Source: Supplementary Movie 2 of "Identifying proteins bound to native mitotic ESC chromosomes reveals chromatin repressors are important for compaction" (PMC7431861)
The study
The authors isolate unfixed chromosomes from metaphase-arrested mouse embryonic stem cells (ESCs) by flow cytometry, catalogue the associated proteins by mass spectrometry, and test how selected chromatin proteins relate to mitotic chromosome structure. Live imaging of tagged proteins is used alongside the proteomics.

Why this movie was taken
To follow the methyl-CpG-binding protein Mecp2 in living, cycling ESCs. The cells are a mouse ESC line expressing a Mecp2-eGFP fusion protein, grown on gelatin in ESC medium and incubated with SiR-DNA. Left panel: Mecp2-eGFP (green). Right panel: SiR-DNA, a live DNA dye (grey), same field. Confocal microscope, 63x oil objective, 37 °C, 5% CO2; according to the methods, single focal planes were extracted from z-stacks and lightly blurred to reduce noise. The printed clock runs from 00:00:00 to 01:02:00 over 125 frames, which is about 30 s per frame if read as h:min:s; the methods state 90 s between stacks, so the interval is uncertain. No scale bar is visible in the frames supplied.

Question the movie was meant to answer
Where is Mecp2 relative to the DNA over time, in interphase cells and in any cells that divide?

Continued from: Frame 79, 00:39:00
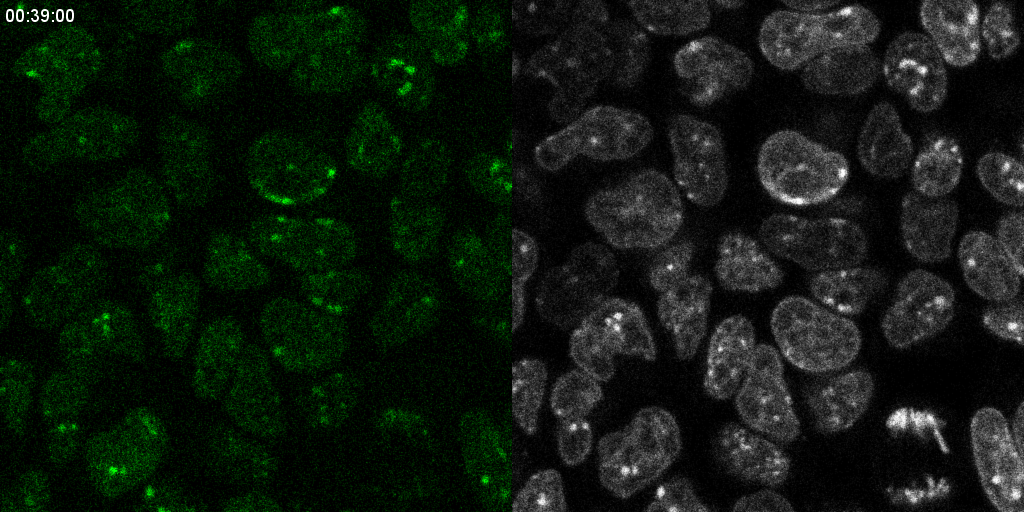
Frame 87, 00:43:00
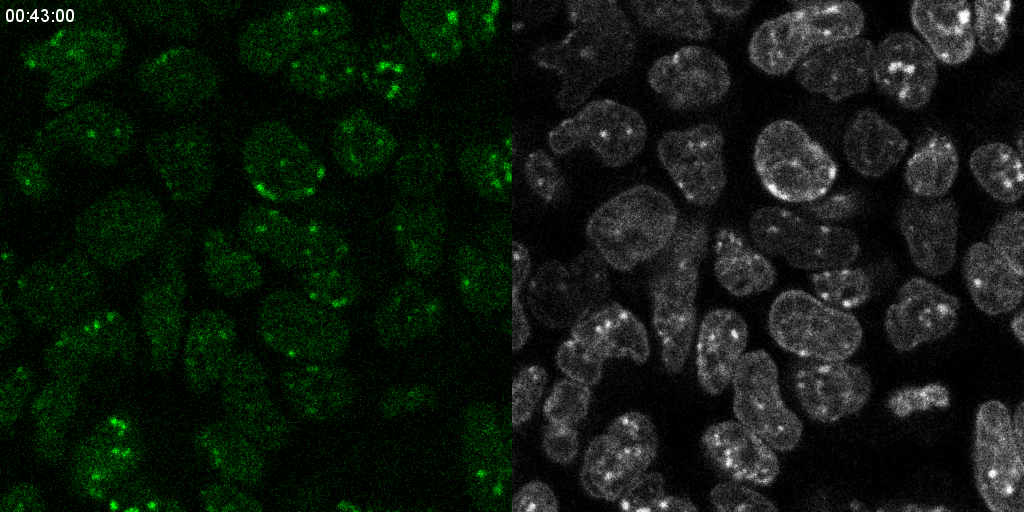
The fifth cell finishes chromosome separation and its visible daughter set begins to loosen, still carrying Mecp2. The long arm still trails at 39:30 but is drawn in by 40:30, as the upper set moves on poleward by about a third of the spacing the sisters had at 39:00 and packs into a dense block. This shows that the arm was a lagging chromosome tail, not a lasting bridge. The set has stopped advancing by 41:00, and from 42:00 it becomes longer, dimmer and less uniformly dense, probably early telophase decondensation, although a focal shift could contribute. Its sister still shows weak Mecp2 at 39:30 as it dims near the field edge and is then lost, so its later Mecp2 cannot be followed.

Mecp2-eGFP strengthens from a faint arc to a short band at 40:30–41:00, then weakens as the DNA spreads. Its signal per unit DNA stays nearly constant throughout, so packing and then dilution of bound protein explain this without new binding or release, as in earlier daughters.

Several interphase nuclei show brighter foci in both channels, consistent with chromocentres entering the plane.

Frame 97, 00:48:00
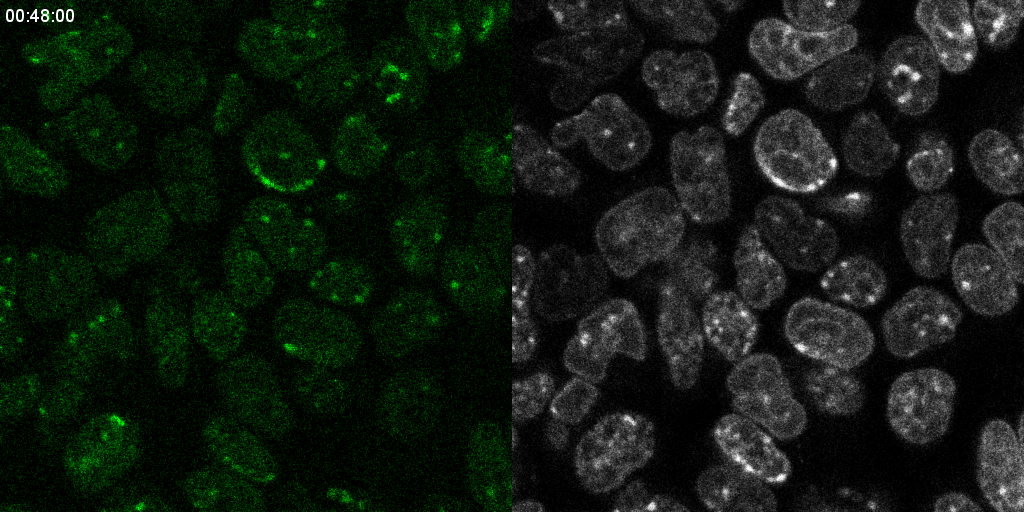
The fifth cell's visible daughter rebuilds an interphase-like nucleus, and Mecp2 remains on its chromatin. The dense chromosome block changes little until 44:00, then broadens into a kidney-shaped mass by 45:30 and a rounded, granular nucleus by 47:00–48:00, about twice the area of the packed set. This supports the earlier reading of early decondensation. Chromatin loosening, envelope reassembly and renewed nuclear import probably drive the swelling together, though neither envelope nor import is labelled.

Mecp2-eGFP changes from a short band to a dim signal across the larger nucleus, at an almost unchanged level per unit DNA, which fits dilution. DNA-dense spots re-emerge inside, probably pericentromeres beginning to regroup into chromocentres, but matching Mecp2 foci are weak and hard to separate from noise.

Elsewhere, the dotted nucleus left of centre is the first cell's upper daughter, which has stayed in view since its division. It becomes rounder and shows more DNA-dense dots, each with a modest Mecp2 focus; regrouped chromocentres or a new section are likely, and another prophase so soon after division is not. A slender, Mecp2-positive nucleus near the top probably just enters the plane. Other interphase nuclei keep Mecp2 at chromocentres, often along the nuclear rim.

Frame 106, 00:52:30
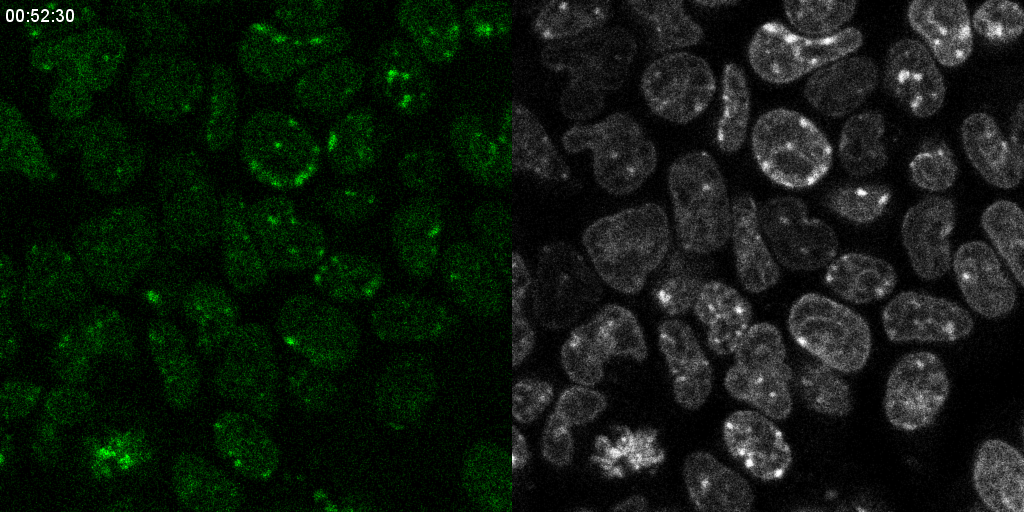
A sixth cell, low on the left, goes from prophase into prometaphase and keeps Mecp2 on its chromosomes. Its speckled nucleus still has a rounded outline at 50:00, then resolves into beaded clumps by 51:00. By 52:00 these have collapsed into a compact, ragged mass with arms projecting outward. Slow condensation followed by this rapid collapse fits envelope breakdown and spindle capture, as in earlier cells, though neither structure is labelled.

Mecp2-eGFP begins as separate foci spread through the nucleus and ends as bright patches towards the middle of the mass, with the outer arms much dimmer. This supports pericentromeric retention, as in the fifth cell's rosette. The brightening probably reflects crowding rather than new binding.

The first cell's daughter, left of centre, keeps its nuclear boundary and its DNA dots with modest Mecp2 foci, as an early interphase nucleus should. Beside it, a compact Mecp2-positive DNA clump appears by 48:30 and persists; it could be a chromocentre in a faint, out-of-plane nucleus or an apoptotic fragment.

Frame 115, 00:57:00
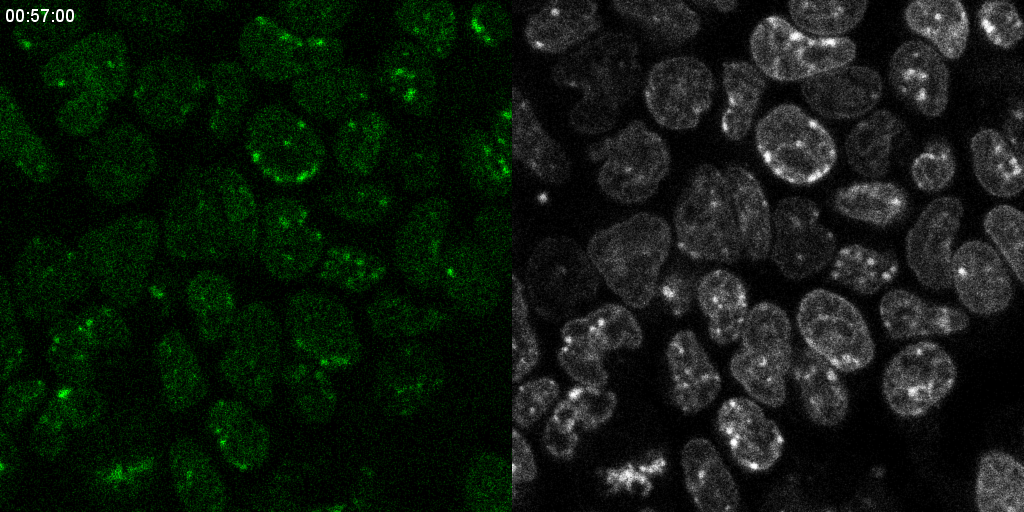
The sixth cell draws its chromosomes from a broad prometaphase mass into a narrow plate, with Mecp2 still bound. The mass flattens quickly, becoming bar-like between 53:00 and 54:00. It then stays clumpy and uneven until 56:00, and is a slightly tilted bar with arms still projecting by 57:00. Spindle microtubules and motors are probably completing congression, so the cell is near metaphase; no sister sets separate. Mecp2-eGFP forms a short line along the bar, as in earlier plates, which again fits pericentromeres held at the equator. Its signal per unit DNA drops by about a fifth, so slight loss or a changed section is possible.

Just above it, a seventh cell moves into prophase. Its lobed nucleus hollows from 56:00, and by 57:00 the DNA lies in coarse rim threads, with one intense Mecp2 patch on a DNA-dense knot.

The fifth cell's visible daughter now shows a bright cluster of DNA-dense spots with matching Mecp2 foci, clear by 57:00, which were weak at 48:00. Chromocentres have either regrouped or come into the plane.

Right of centre, a nucleus with smooth edges at 52:30 shows scattered DNA dots with matching Mecp2 foci and a weaker outline by 57:00. Early prophase or a grazing section are both possible. The compact clump left of centre sits at the edge of a faint, rounded nucleus, which favours a chromocentre over an apoptotic fragment.

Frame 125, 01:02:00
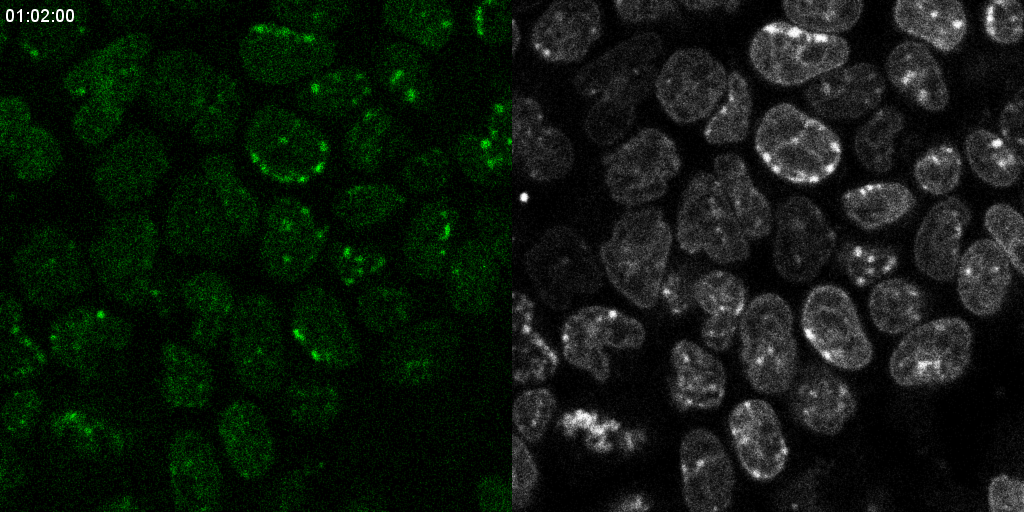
The sixth cell divides and the seventh goes through prometaphase, both with Mecp2 still on their chromosomes. The sixth cell's plate is one bar at 58:30 and two closely spaced parallel bands at 59:00. These open around a gap at 59:30 and are two well-separated, compact sets by 01:00:00, the same abrupt anaphase as in the fourth and fifth cells. One set reaches the field's bottom edge, while the other comes to lie end to end with the seventh cell's chromosomes, where it dims separately by 01:02:00. Mecp2 is present on both sets at nearly equal levels per unit DNA, a little below the plate and spread more evenly.

In the seventh, the rim threads lose their outline by 58:00 and collapse into ragged clumps by 58:30–59:30, then lie as an uneven bar from 01:00:30, fitting envelope breakdown and spindle capture. Its intense Mecp2 patch follows the largest clump and spreads into several spots along the bar.

The dotted nucleus right of centre shrinks to a few Mecp2-positive clumps without forming chromosomes, favouring a grazing section over prophase. Interphase cells keep Mecp2 at chromocentres to the end.

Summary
Mouse ESCs keep Mecp2 on their chromatin through the cell cycle. In interphase, a faint nucleoplasmic pool surrounds bright foci on DNA-dense chromocentres; in mouse cells, including ESCs, this depends on the methyl-DNA-binding domain (PMC11079052). A probable mitotic cell is already cut by the left edge at the start. Around 07:00 the first cell enters mitosis; its chromosomes condense, gather by 09:00–11:30 and separate at about 15:30. A second cell forms a plate by 15:00 and probably divides near 18:00; a third condenses by 19:00 and probably divides near 29:00. In each only one daughter set is seen, later decondensing. The fourth goes from scattered chromosomes (21:00) to a plate (about 25:00), splits at 27:00 and rebuilds daughter nuclei by 35:00. The fifth forms a rosette at 29:00–30:30, separates by 39:00, and its visible daughter is nucleus-like by 48:00. The sixth separates at 59:00–60:00, as the seventh condenses. Mecp2 crowds together as chromosomes gather and dims as daughter chromatin expands, mainly through packing and dilution. If stacks were 90 s apart, true times are threefold longer.

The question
The movie answers clearly that Mecp2 colocalises with DNA in interphase and stays detectable on chromosomes through division. Chromocentre foci persist from 00:00 to 62:00. Mecp2 lies on prometaphase chromosomes (22:30, 30:30), plates (15:30, 26:00, 36:30), separating sets (19:00, 28:00, 60:00) and re-forming nuclei (35:00, 43:00–48:00), with at most a faint cytoplasmic haze. In the fifth cell Mecp2 per unit DNA is nearly constant from plate to new nucleus, apart from a brief dip as the sisters part. In the first it fell by about 40% before anaphase, and in the sixth by about a quarter, while the colony stayed steady, so partial release in some cells, or a changed section, is not excluded. It answers only partly where Mecp2 sits along each chromosome. The rosette's inner foci, the pole-facing bias on separating sets, and lines about a fifth narrower than the DNA on several plates favour pericentromeres, but the second cell's plate shows no such narrowing, arms carry some signal, and there is no centromere marker. Single planes prevent measuring total retention or exchange.

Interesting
First, the fifth cell's daughter is round by 48:00, but bright Mecp2 foci on clustered DNA spots appear only by 57:00. The first cell's daughter, in contrast, holds modest foci, matched in DNA and Mecp2, from 28:00 onward. Chromocentre clustering may lag behind nuclear reassembly, or the spots may simply have come into the plane. I am moderately sure of the pattern in one cell and unsure of its cause. Whole-volume imaging with a major satellite label and FRAP would separate clustering from rebinding.

Second, one nucleus keeps Mecp2-rich chromocentres along its rim at 15:30, 28:00, 43:00 and 62:00, and is the same cell throughout, while neighbours have interior or few foci. Stable tethering is possible; MeCP2 is reported to interact with the lamin B receptor (PMC3477090). Three-dimensional tracking with a lamina marker, then lamina perturbation, would test this.

Third, the fifth cell's long arm trails at 39:00–39:30 and is recovered by 40:30. It may reflect delayed arm resolution or simply a long telocentric chromosome. The event is clear, but its cause is a guess; chromosome-specific labels and mild topoisomerase II inhibition could distinguish these, with the frequency compared in Mecp2-deficient cells.

